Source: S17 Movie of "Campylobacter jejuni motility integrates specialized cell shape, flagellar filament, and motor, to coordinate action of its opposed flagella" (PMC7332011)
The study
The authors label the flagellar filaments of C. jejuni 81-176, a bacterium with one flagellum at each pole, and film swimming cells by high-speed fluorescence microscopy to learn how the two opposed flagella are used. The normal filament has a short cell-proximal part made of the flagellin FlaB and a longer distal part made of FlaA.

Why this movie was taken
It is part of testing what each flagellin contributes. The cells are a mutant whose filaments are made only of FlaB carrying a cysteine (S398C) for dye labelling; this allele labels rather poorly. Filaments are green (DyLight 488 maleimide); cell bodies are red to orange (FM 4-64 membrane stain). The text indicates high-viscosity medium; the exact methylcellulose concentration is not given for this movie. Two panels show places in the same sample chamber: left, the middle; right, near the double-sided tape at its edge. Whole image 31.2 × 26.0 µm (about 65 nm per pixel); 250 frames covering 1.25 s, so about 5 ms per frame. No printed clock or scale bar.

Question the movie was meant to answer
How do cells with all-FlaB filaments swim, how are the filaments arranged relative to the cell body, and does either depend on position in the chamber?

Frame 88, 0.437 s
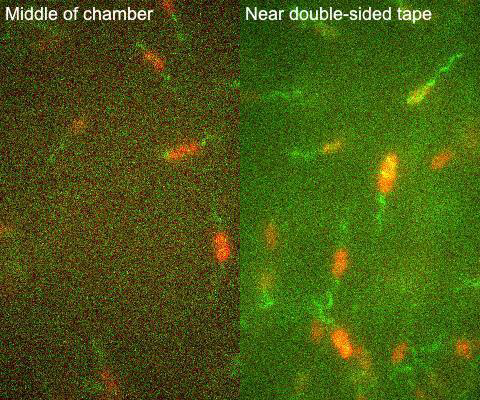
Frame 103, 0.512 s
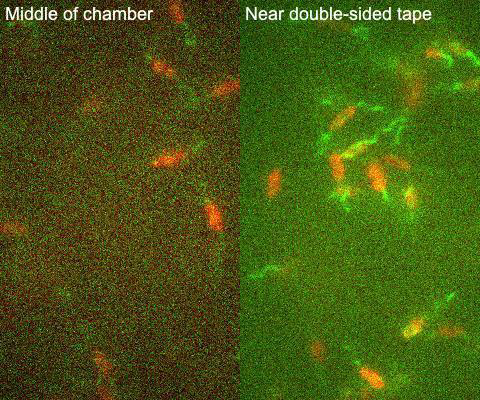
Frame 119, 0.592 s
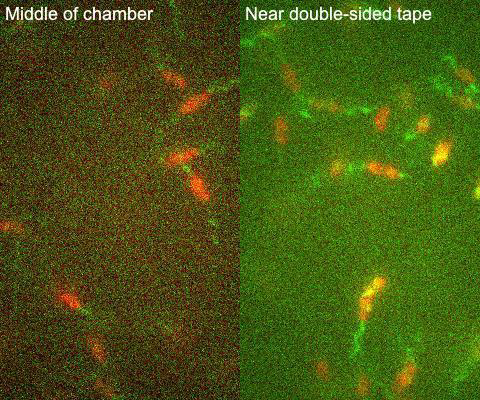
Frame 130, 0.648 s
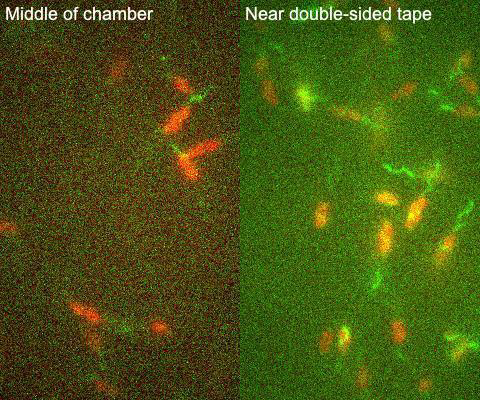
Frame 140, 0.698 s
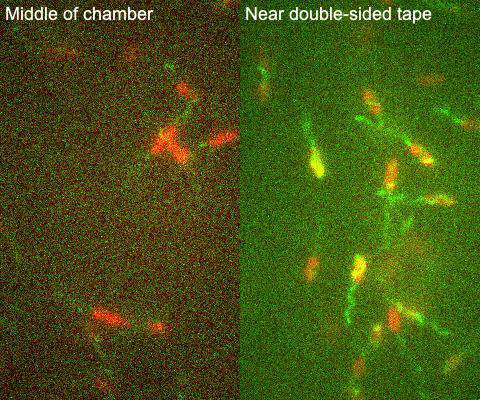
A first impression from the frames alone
Filaments made only of FlaB appear to wind around the body during fast runs. Slanted or broken dye bands cross these bodies while a second filament trails and the cell runs at about 60-90 µm/s. In one cell the bands cover the leading two-thirds of the body and spare the rear, as expected of a leading filament wound back from the front pole. Another movie of the study is reported to show impaired wrapping when FlaB runs the full length, so wrapping here suggests the defect is conditional. The bands also offer a way to measure wrapped pitch and length.

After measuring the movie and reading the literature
All-FlaB filaments wrap most fast cells, as published
Most fast Campylobacter cells whose tail filaments are built only from the minor protein FlaB wind the front filament around their bodies, as the authors already state for this movie, although one very fast cell keeps its front filament stretched out ahead.

Limits first. No second all-FlaB swimming movie was tested, sheared or dye-matched controls cannot be had from these files, and band movement was significant in only 2 of 5 banded cells, one of them nominally. Cause was not tested.

What is seen: dye bands lie across cell bodies at all three places and on a fourth cell, in cells running at 73-83 um/s. In two cells the bands favour the front and middle and spare the rear, as expected of a filament folded back from the front pole; in two others they do not.

The first reader would have dropped the idea if bands were fixed to the body. In the S-banded cell they are not: the green profile anticorrelates at one frame and correlates at two, none of 2,000 shuffles matches it, and red shows nothing of the kind. The ~10 ms period fits the paper's ~100 Hz, but at ~5 ms per frame rate and sense are open. The central cell does not show this alternation; two others were too short to tell.

A rough census with cut-offs set afterwards puts a bright body and no front filament in 23 of 32 fast near-tape tracks. A front signal appears in 6 of 32 there and in 13 of 19 middle tracks, neighbours included. The direction agrees with the paper, but panels differ in dye and background.

The paper already reports this: all-FlaB cells near the tape almost always wrap, those in the middle tend not to, and it ties this to speed and a stiffer filament. Its Fig 1A shows the same wrapped appearance in another strain. S5 identifies the weakly labelling allele used here; S8 shows only agar swimming. 'The defect is conditional' is the published conclusion.

Two details go against a simple speed rule. One near-tape cell ran at 86 um/s with filaments extended at both poles, still so in its later frames, away from neighbours behind it; a 73 um/s candidate is doubtful. And up to 3 of 19 middle tracks look wrapped, one at 20 um/s for 60 frames. Both fit 'almost always' and 'tended to', and the reply to reviewers, which says velocity is relatively unimportant while torque and viscosity matter, unlike the Discussion's emphasis. A lophotrichous model gives a torque threshold rising with stiffness. One cell cannot decide. The useful next step is per-cell speed, motor rate and wrapped state in all-FlaB cells across an oxygen gradient.

Verdict: real, correctly read, already in the source paper.

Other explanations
(1) Neighbour's filament over the body: for, crowding; against, bands stay with C for at least 12 frames. About 0.03.
(2) Fixed dye or red leaking into green: against, green alternates in C and red does not, and equally red F and G lack bands; but only 2 of 5 banded cells showed significant movement, so fixed dye is not excluded cell by cell. About 0.03 overall.
(3) Helical body passing in and out of focus: for, red stripes drift in some bodies; against, red and green time courses differ in C. About 0.03.
(4) Place dependence set by motor torque, not drag or speed: for, the reply to reviewers says torque and viscosity matter, and a lophotrichous model has a torque threshold rising with stiffness; against, the paper prefers drag; nothing here separates them. About 0.4, not exclusive of drag.
(5) Wrapping causes the speed: for, Fig 1E-F, wrapped cells are faster; against, S6 shows a general slowing in the middle and the paper says WT stays wrapped there. About 0.1 as main cause.

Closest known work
Nearest, opened: PMC7332011 (source), same strain, movie and finding. Left as new: only body-frame band movement (1 clear, 1 nominal of 5 cells), a rough track census, and one fast unwrapped cell.
PMC6299084 (opened at passages): Shewanella putrefaciens; proximal FlaA stabilises, FlaB-only cells form screws at high viscosity. Same idea of flagellin tuning wrapping; one polar flagellum, other flagellins.
PMC9021275 (opened at passages): model of lophotrichous bacteria, torque threshold for wrapping rises with filament stiffness; not bipolar.
PMC6158295 (abstract only, not opened): Helicobacter suis, one bundle wrapped and one extended, or both extended; no flagellin mutants.

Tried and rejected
Half-frame-rate alternation as a general assay: significant in 2 of 5 banded cells only. Correction: a check's 'mid 170' row measured the wrong cell (28 um/s); a check measured the right one (20 um/s; body 15/32/33 rear/mid/front, lead 2.5), so it is a possible slow wrapped cell, not a weak measurement. My earlier '80-83 on body' comparators were bright wrapped cells; the 32-track list shows wrapped bodies from about 35 up, so the contrast with the exception (18) is about 2-fold or more. G served both as a no-band control and as the doubtful second exception: it is one cell. Tape tracks with high lead at frames 36-49, 47-56, 61-73 and 217-237 are crowded or unclear and not counted as exceptions. F (66 um/s) shows little dye on the body and no clear arrangement. A 58 um/s crowded cell rejected. Band slant as handedness: focal side unknown. Pitch against wild type: not measured.

